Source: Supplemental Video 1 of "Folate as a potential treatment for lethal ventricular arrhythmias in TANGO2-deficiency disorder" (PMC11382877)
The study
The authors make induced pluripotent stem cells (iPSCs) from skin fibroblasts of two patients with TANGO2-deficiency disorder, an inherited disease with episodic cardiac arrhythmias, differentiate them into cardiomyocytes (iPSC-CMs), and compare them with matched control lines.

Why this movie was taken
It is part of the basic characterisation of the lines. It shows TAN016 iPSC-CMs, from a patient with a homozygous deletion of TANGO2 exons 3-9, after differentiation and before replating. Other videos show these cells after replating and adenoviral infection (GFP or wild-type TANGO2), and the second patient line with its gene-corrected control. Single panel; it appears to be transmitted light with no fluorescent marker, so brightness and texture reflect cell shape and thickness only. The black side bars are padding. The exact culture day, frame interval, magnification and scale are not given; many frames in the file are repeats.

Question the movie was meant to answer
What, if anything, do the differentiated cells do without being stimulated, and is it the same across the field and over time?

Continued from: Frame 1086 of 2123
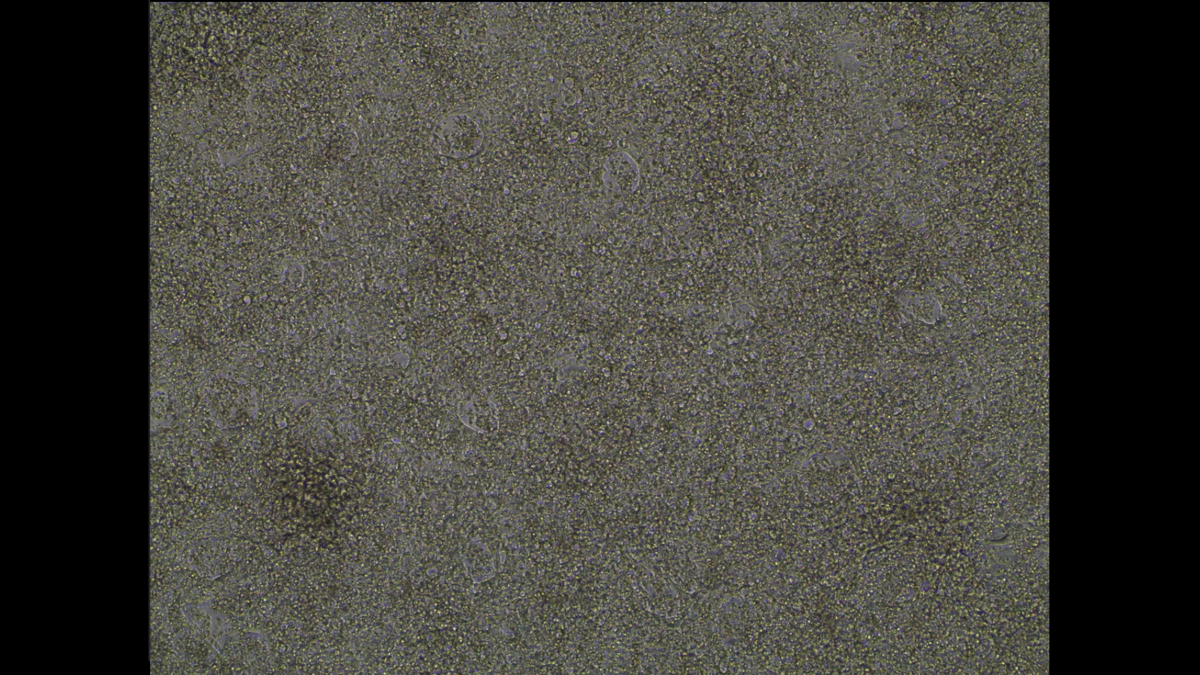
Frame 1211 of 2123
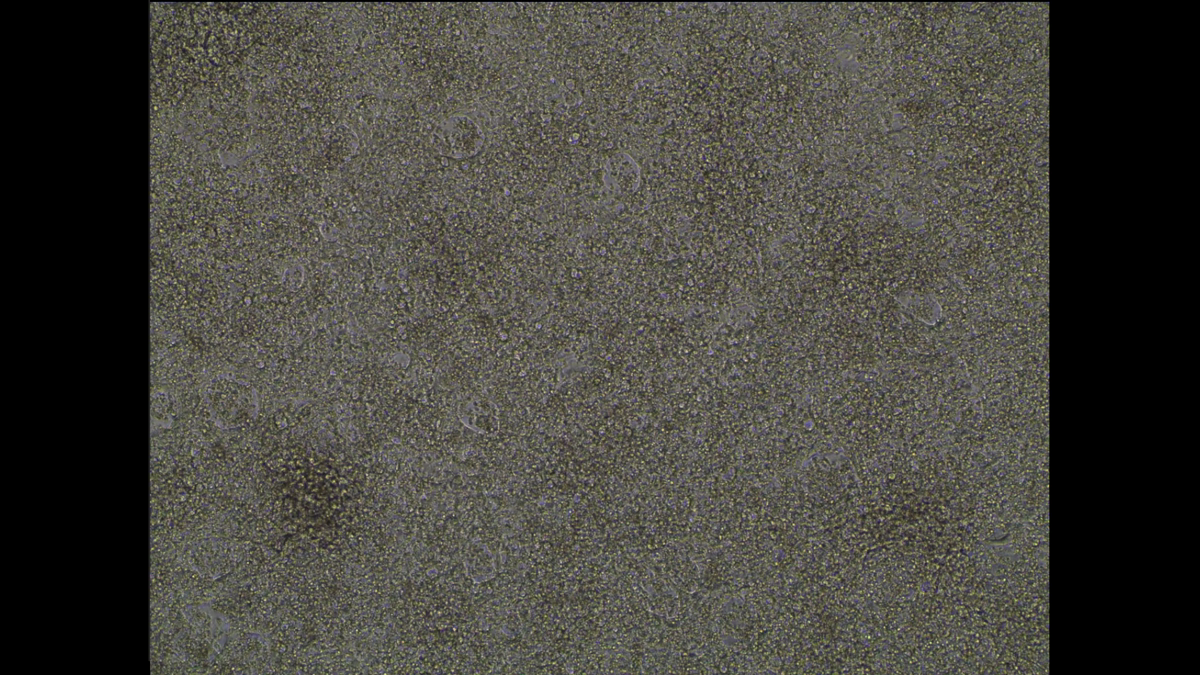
Regular beating continues, with three contraction waves from the right-hand side toward the upper-left patches near frames 1087-1103, 1141-1159 and 1193-1207. The interval between beats is about 54 frames, and it hardly varies: almost every part of the sheet fires at intervals of 48-58 frames. This is the most uniform stretch of the recording, and shows that a sheet made of TANGO2-deficient cells can pace and conduct steadily.

The geometry is nonetheless shifting. The first front runs mostly sideways across the sheet. In the next two it tilts so that it arrives from the lower edge, and its end lags beside the right-hand patch, where cells are still moving around frames 1165-1181, long after the rest have shortened. The same lag appeared when the front bent in this way earlier. Slow or detoured excitation there leaves a pocket that recovers late, which could make a following wave fail locally, although none does so here. The source may be drifting, or more than one group may lead in turn.

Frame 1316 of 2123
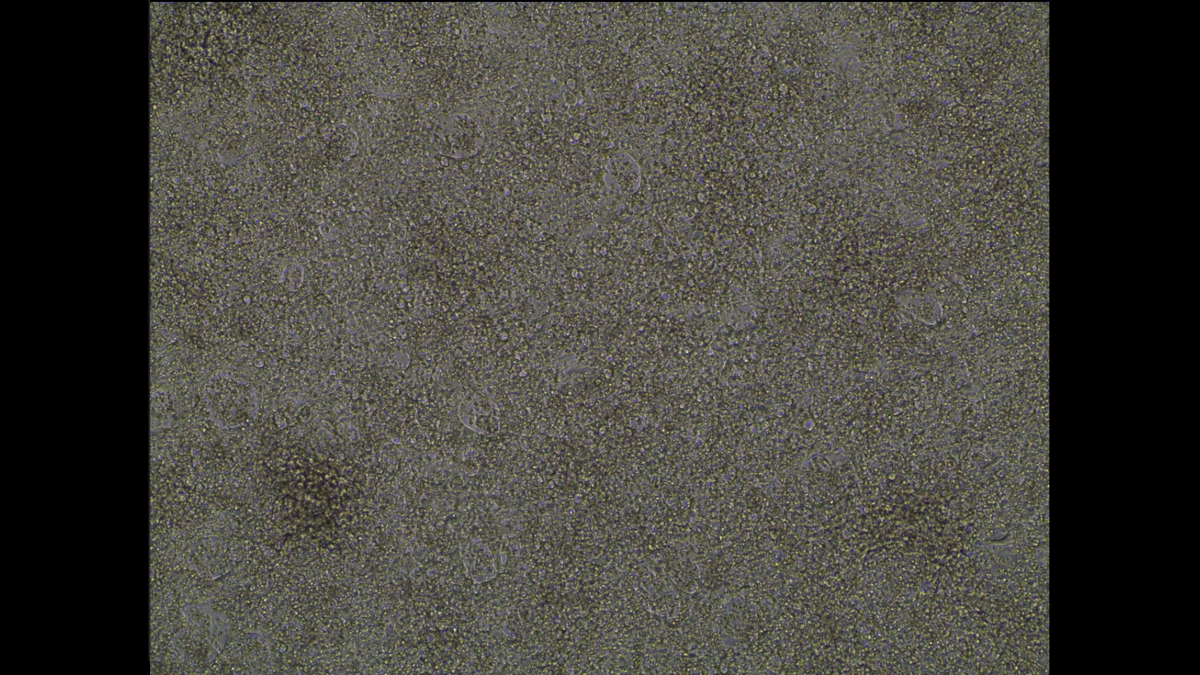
The patient's sheet still beats about every 56 frames, but the wave changes its entry point for one cycle, repeating a pattern seen earlier. After the previous front dies out, shortening begins near frame 1241 beyond the right-hand patch, toward the upper-right corner, and joins activity from the right-hand mound. The combined front moves across the middle of the sheet to the left-hand mound and upper-left edge by about frame 1265. The next beat, from about frame 1305, returns to the right-hand side and sweeps in the usual direction.

As before, this shift follows beats whose ends lagged beside the right-hand patch. Late excitation emerging from that region, or from just outside the view, could therefore lead the next beat; a second pacemaking site is the alternative.

Strong motion above the upper-middle ring near frames 1277-1285 is cells lengthening after deep shortening, not an additional beat. Rhythm is kept while the route varies, so the timing of a beat and its direction of spread are separately unstable here.

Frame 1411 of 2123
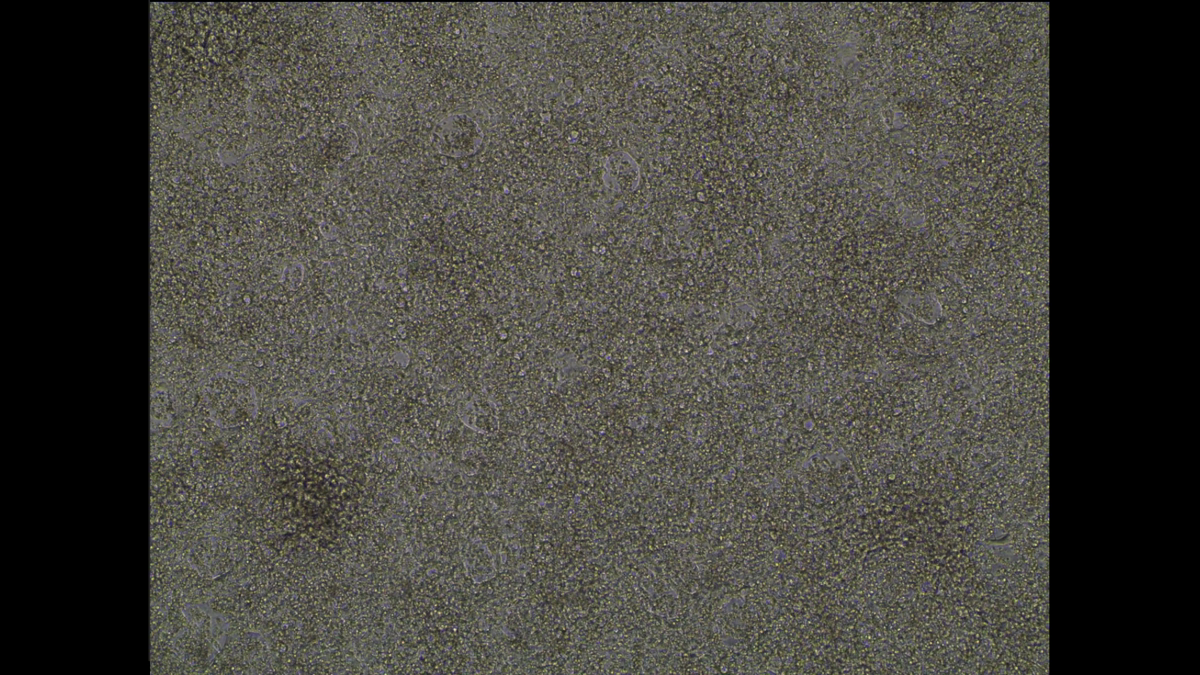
The patient's cardiomyocytes beat in order again. The front already under way completes its crossing to the upper-left edge by about frame 1321, the sheet becomes quiet, and the next wave runs from beside the right-hand mound across to the upper-left patches near frames 1361-1377. A further one has begun at the right-hand mound by frame 1405 and is moving through the middle at the end. Successive beats near the mound are about 50-56 frames apart.

The waves again tilt toward an approach from the lower edge, and cells beside the right-hand patch are late in the beat near frame 1377. Relaxation-like motion follows in the same order as contraction.

The newest front leaves somewhat early, some 48 frames after the last one started there, so it may be entering tissue that has had less time to recover. That would make failure near the late-activated patch more likely, but here the front is still continuous and advancing. Electrical events can only be inferred, since what is seen is shortening.

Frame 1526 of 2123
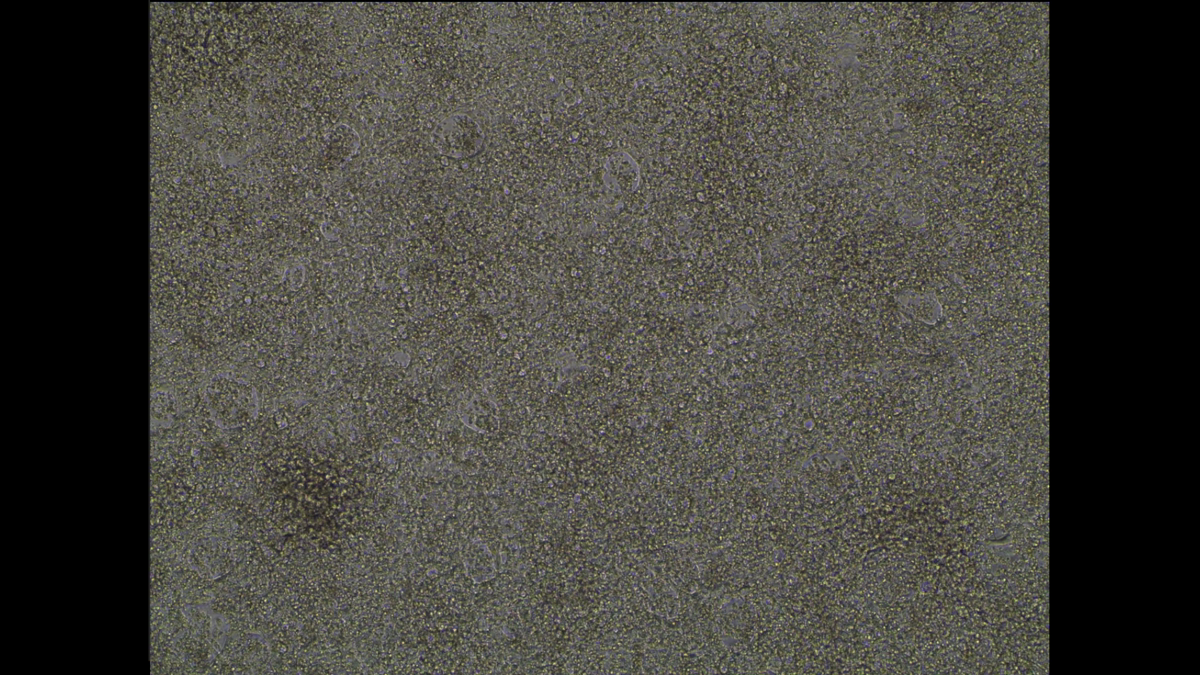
The wave breaks and circles once more, this time around the upper-left patches. The front from the right-hand mound crosses to the left-hand mound by about frame 1417 and the upper-left patches by 1433, but its other end does not reach the upper right. It turns by the upper-middle ring (frames 1445-1453), runs back down through the middle to the left-hand mound by 1469, and returns to the upper-left edge by about 1481. The rotation is again clockwise.

Excitation then passes along the edge above the patches and emerges for another part-turn as a curved front across the upper half near frame 1517. A separate wave leaves the right-hand mound at the same time, so two waves now share the sheet. During this time much of the right-hand side misses a beat.

A smaller loop suggests the centre of rotation is not tied to one structure and can move with the pattern of recovery. Fixed heterogeneity may start the break, while refractory tissue decides where the wave goes next.

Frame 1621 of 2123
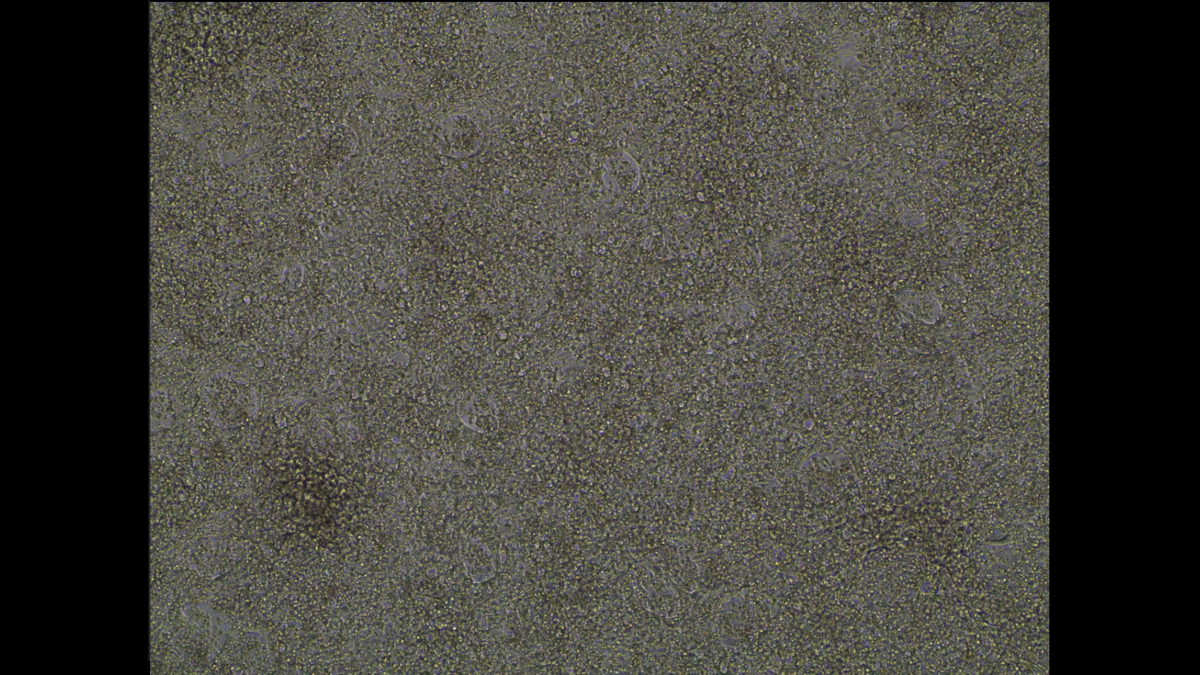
The rotation dies and the patient's sheet returns to a single travelling beat. At the start the curved front around the upper-left patches runs to the upper-left edge by about frame 1537 and the wave from the right-hand mound spreads below it. They meet and no further shortening emerges, which fits each entering tissue the other has just used. Weaker arcs spreading through the upper half around frames 1545-1557 are probably relaxation.

A new front leaves the right-hand mound near frame 1573 and sweeps to the upper-left patches by about 1591, followed by a quiet sheet. The right-hand mound thus keeps its usual spacing of about 56 frames across the episode, as if the source had continued to fire regardless, while cells elsewhere waited longer.

This supports two separate processes: a steady source at or beyond the right-hand side, and intermittent circling in tissue that it does not fully control. The next beat has begun near the right-hand mound as the interval ends.

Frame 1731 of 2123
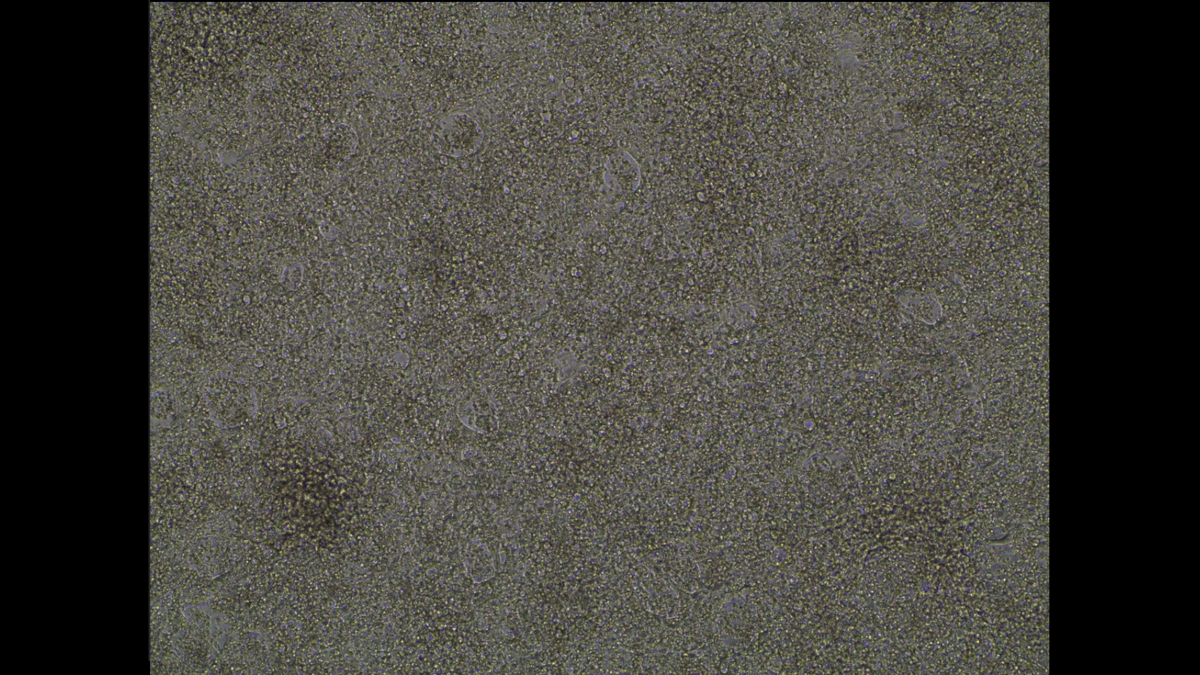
The patient's sheet enters another circling episode. The beat from the right-hand mound reaches the upper-left patches by about frame 1641, but its end bends at the upper-middle ring (1649) and turns back past the right-hand patch (1657-1665) and the right-hand mound (1669-1677). It then runs through the lower middle (1685) to the left-hand mound and the upper-left patches by 1697, reaching the upper-middle ring again near 1705. That is a complete clockwise turn in about 56 frames.

A second turn starts at once: cells right of the ring shorten around 1721-1729, and the front is heading toward the left-hand mound by 1733. This time it cuts across the middle of the sheet without first passing the right-hand mound, so the loop has tightened.

The circling period equals the usual beat interval, so counting beats at one spot would show little wrong; only the direction of spread reveals the reentry. Cells inside the loop are alternately stretched and shortened by neighbours that are out of step with them.

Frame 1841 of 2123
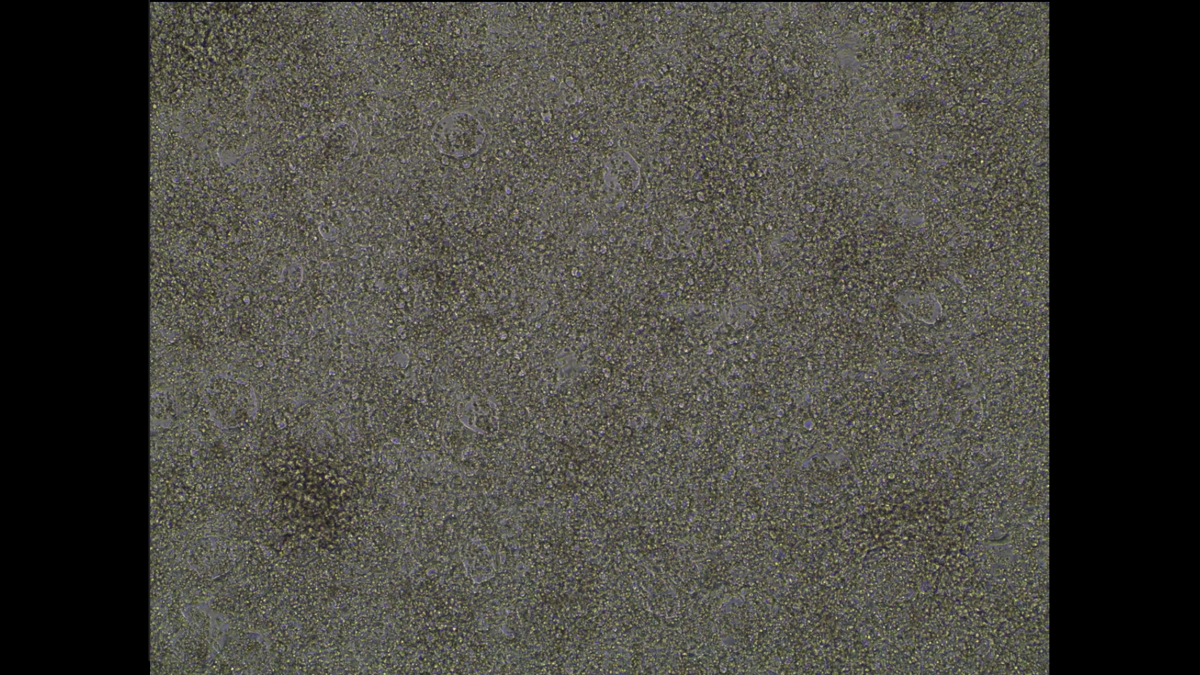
The circling wave sustains itself without visible interruption. Shortening moves over the left-hand mound near frame 1741 and the upper-left patches by 1757, passes along the edge above them, and reappears toward the upper right at 1777. It sweeps back through the upper-middle ring as a broad arc near 1785 and down the left by 1797. The next turn repeats this path, with the front again toward the upper right near frames 1833-1841. Each turn takes about 56-60 frames and runs clockwise.

The centre has settled near the upper-left patches and the upper-middle ring, and part of the loop probably lies beyond the edge of view. A separate wave enters from the corner by the right-hand mound near frame 1785 but does not take over the sheet, since the circling front meets it. Cells on the right are activated less often than usual, and many sites miss a beat.

A reentrant wave no longer needs a pacemaker: it re-excites its own path as fast as that path recovers. Why it persists longer here than before is unknown.

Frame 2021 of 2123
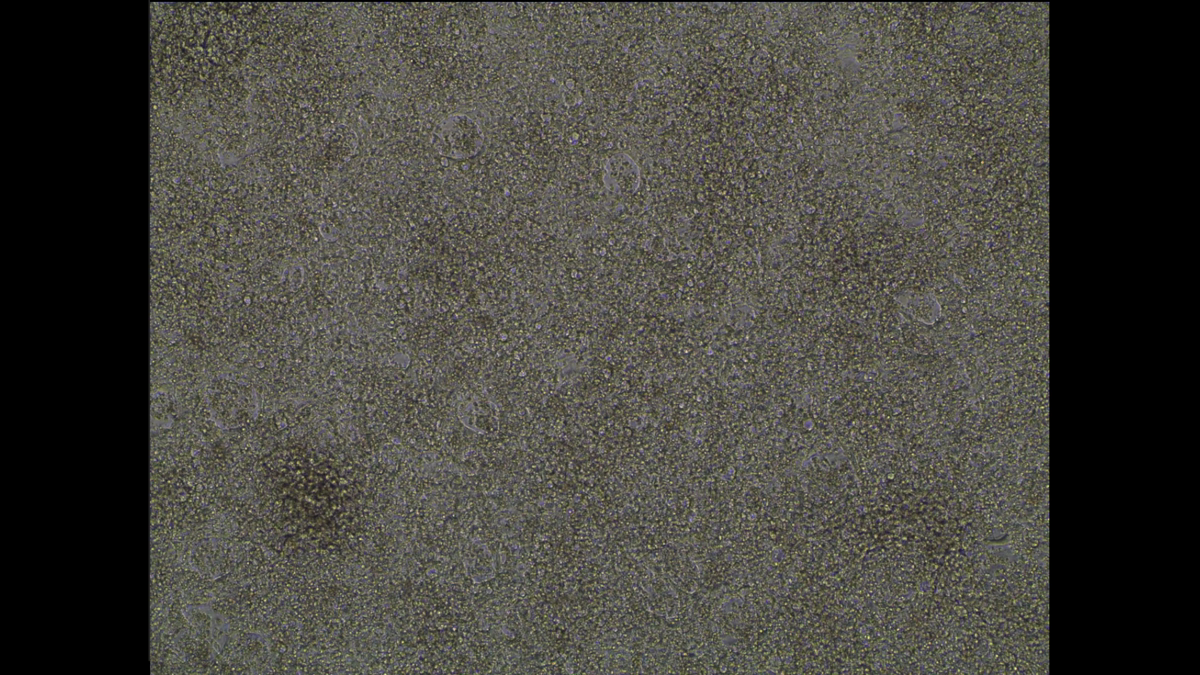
The long circling episode ends and the patient's sheet goes back to waves from the right-hand side. The front makes a further clockwise turn, passing the upper-middle ring near frame 1845, the upper-left edge by 1861 and the upper right again by 1897. At each pass, near frames 1845 and 1901, a wave also enters from the corner by the right-hand mound. After the second meeting shortening fades at the upper-left edge by about 1925 and does not re-emerge. From its start near frame 1649 the wave completed about five turns.

Weaker arcs around frames 1929-1945 are the upper cells lengthening. A single front then leaves the right-hand mound near 1953 and crosses the sheet by 1973, and the next is sweeping from the same place between 2009 and the end, about 56 frames later.

Meeting a wave from the usual source again precedes recovery, as after earlier episodes, so such collisions probably close the excitable gap that reentry needs. Orderly conduction returns in the first beat afterwards, arguing against lasting damage or loss of coupling.

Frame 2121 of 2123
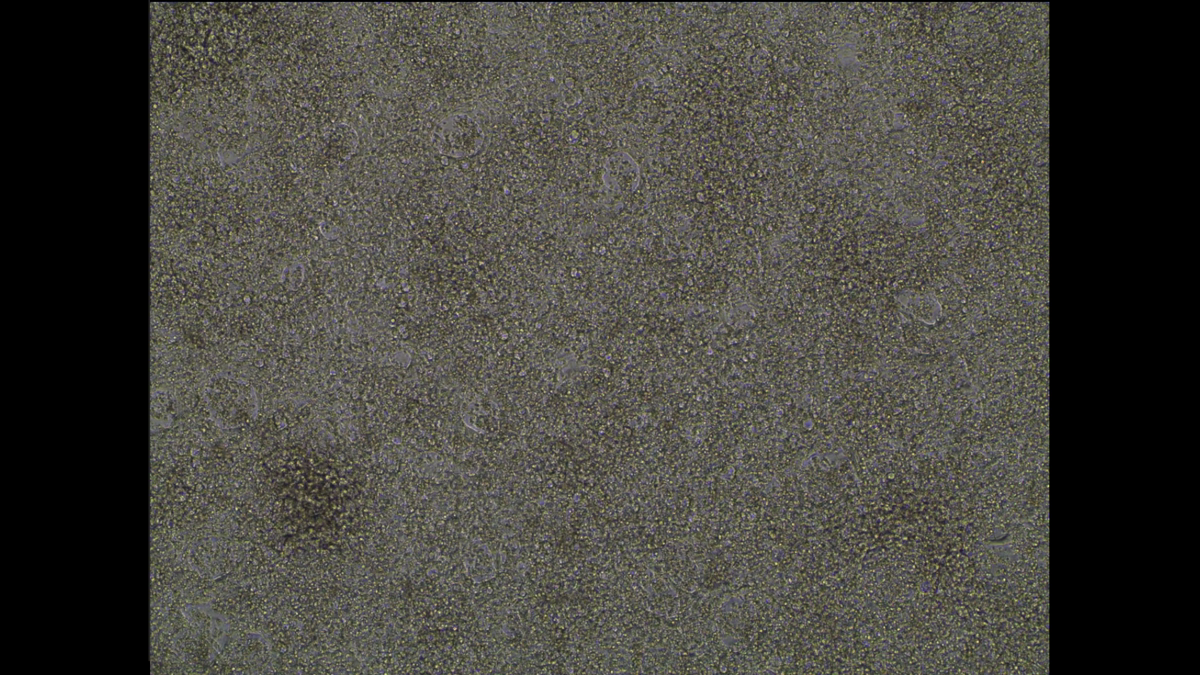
The movie ends with the wave circling once more through the patient's sheet. The front that crossed to the upper-left patches by frame 2021 also bends past the right-hand patch (2029-2037) and back to the right-hand mound, where cells shorten again near 2045-2049, about 40 frames after they started the previous beat. It then runs through the lower middle (2057-2065), over the left-hand mound (2073-2077) to the upper-left patches (2085-2093), around the upper-middle ring by 2101-2105 and down toward the left-hand mound by 2121. The path and clockwise sense match the earlier episodes.

The cells are therefore still contracting strongly and coupled at the end, with no detachment or sustained contracture. What varies is the route: orderly waves from one side alternate with reentry that begins beside the right-hand patch when a front bends there. Slow recovery, patchy coupling or non-muscle cells could each provide the weak spot. Because this view has no matched control, the tendency to circle cannot be assigned to TANGO2 loss.

